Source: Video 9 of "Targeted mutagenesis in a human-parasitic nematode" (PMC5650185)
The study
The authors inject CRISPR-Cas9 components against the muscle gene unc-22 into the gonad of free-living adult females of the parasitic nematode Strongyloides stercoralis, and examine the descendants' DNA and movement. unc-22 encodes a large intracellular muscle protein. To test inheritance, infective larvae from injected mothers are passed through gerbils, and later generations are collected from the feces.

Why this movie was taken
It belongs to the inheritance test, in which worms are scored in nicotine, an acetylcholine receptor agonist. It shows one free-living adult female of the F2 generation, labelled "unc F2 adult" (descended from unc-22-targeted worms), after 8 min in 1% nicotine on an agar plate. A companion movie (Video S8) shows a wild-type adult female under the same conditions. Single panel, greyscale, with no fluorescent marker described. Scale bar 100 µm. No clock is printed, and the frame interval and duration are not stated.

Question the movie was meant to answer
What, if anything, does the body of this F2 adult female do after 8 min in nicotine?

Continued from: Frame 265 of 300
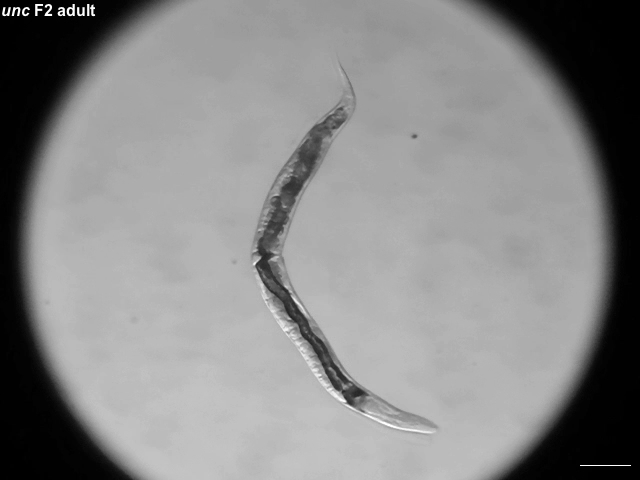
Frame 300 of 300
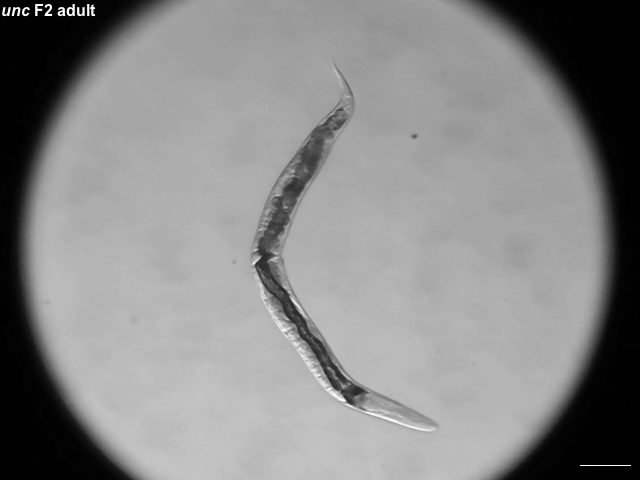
Her muscle is still cycling between tension and release as the movie ends, and regions again act separately. The head flexes a further 20 µm inward by 267 and is back by 271, while the tail tip stays in and then swings outward by roughly 20 µm at 269. The head follows outward by 273, closes a little, then jerks outward by about 27 µm in the single frame to 278, while the tail tip shifts slightly inward. Both ends are partly closed by 283, the head by about 45 µm; they reopen by 288 and close again by 294.

By 300 the head is within about 5 µm of its position at 265, but the pharyngeal region is straighter and the bend is concentrated at its hinge with the intestine. The tail tip lies about 13 µm outward while the hook's bend has hardly shifted, so outer-side tail muscle probably shortened locally.

Over the whole movie she jerks repeatedly in place, neither rigidly paralysed nor crawling. The companion wild-type female in the same nicotine is almost motionless over as many frames, her head tip staying within about 12 µm against more than 130 µm here. That is the difference expected if twitchin is lost, and it makes ordinary nerve-driven movement that survives nicotine less likely, though only DNA sequence can tie it to *unc-22*.

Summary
In nematodes, body-wall muscles pull against a pressurised body and cuticle, with motor neurons timing alternate contraction on opposite sides. Nicotine activates muscle acetylcholine receptors directly. In *C. elegans* it stops wild-type worms, whereas losing twitchin, the UNC-22 protein, causes twitching that nicotine enhances (PMC9935820).

No frame interval is given, so times are frame numbers. The F2 female stays in an open C and jerks in place throughout. Her neck swings most, but her tail moves too from the first frames (2–12), and both flex by 44. Inner-side tension rises abruptly at 53 and 174–176, falls suddenly at 86, 178 and 191, and spreads unevenly at 79–84, when the tail snaps before the head. Around 120 her neck curves opposite to the C, so outer muscle probably shortens too. From 197 to 250 she repeatedly opens and closes. Her ends often move together, as at 265, but separate at 88–91, 157–159, 255–264, 269–271 and 278. She ends more open than she began, still moving at 294–300. No bend travels steadily along her trunk, and she makes no clear progress.

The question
After 8 min in nicotine, this female jerks repeatedly in place. Her neck bends and straightens, her posterior half flexes less, and her trunk stays comparatively quiet. She is neither rigidly paralysed nor crawling. The movie answers what her body does clearly: abrupt movements appear at 52–53, 147–155, 173–178, 190–191 and 264–265, and movement continues to 300.

It answers only partly whether this is an *unc-22* twitch. The companion wild-type female stays almost motionless in the same nicotine: her head tip keeps within about 12 µm and never moves more than about 2.5 µm between frames, against more than 130 µm overall and up to 40 µm in one frame here. Movement that nicotine abolishes in wild type but not in her fits twitchin-deficient muscle, and makes ordinary surviving motor-neuron activity less likely. Still, it is one animal of each kind, without her genotype, so it cannot by itself establish inheritance of a mutation.

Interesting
1. Her largest bends hinge near the pharynx–intestine junction, while the trunk moves little (73, 160, 204). The wild-type female's tiny movements are also largest at the head. Neck muscle may respond differently to nicotine, or the slimmer neck may simply bend more easily. The pattern is clear; its cause is uncertain. Calcium imaging of muscle alongside curvature measurements could separate these.

2. Her ends often close together but sometimes uncouple (264 versus 265), and the tail can lead (79, 174, 180). This could reflect shared nerve bursts, local muscle twitches, or a stiff trunk swinging passively. A leading or solitary tail is hard to explain by passive swinging from the neck alone. I am fairly sure of the variable coupling, not its source. High-speed curvature tracking, repeated after silencing motor neurons, would test it.

3. Her C becomes more open in the last third: the mid-body bend falls from about 60° before frame 200 to about 53° afterward, and by 300 both head and tail tip lie roughly 40–50 µm outward of frame 1. The head's path fluctuates, with an earlier open phase at 101–150, but the mid-body change largely persists to the end. Inner-side tone may be declining through receptor desensitisation or fatigue, or this may be one long open phase. Confidence in the change is good, in its cause low. Longer recordings, different nicotine doses and washout could distinguish a trend from cycling.

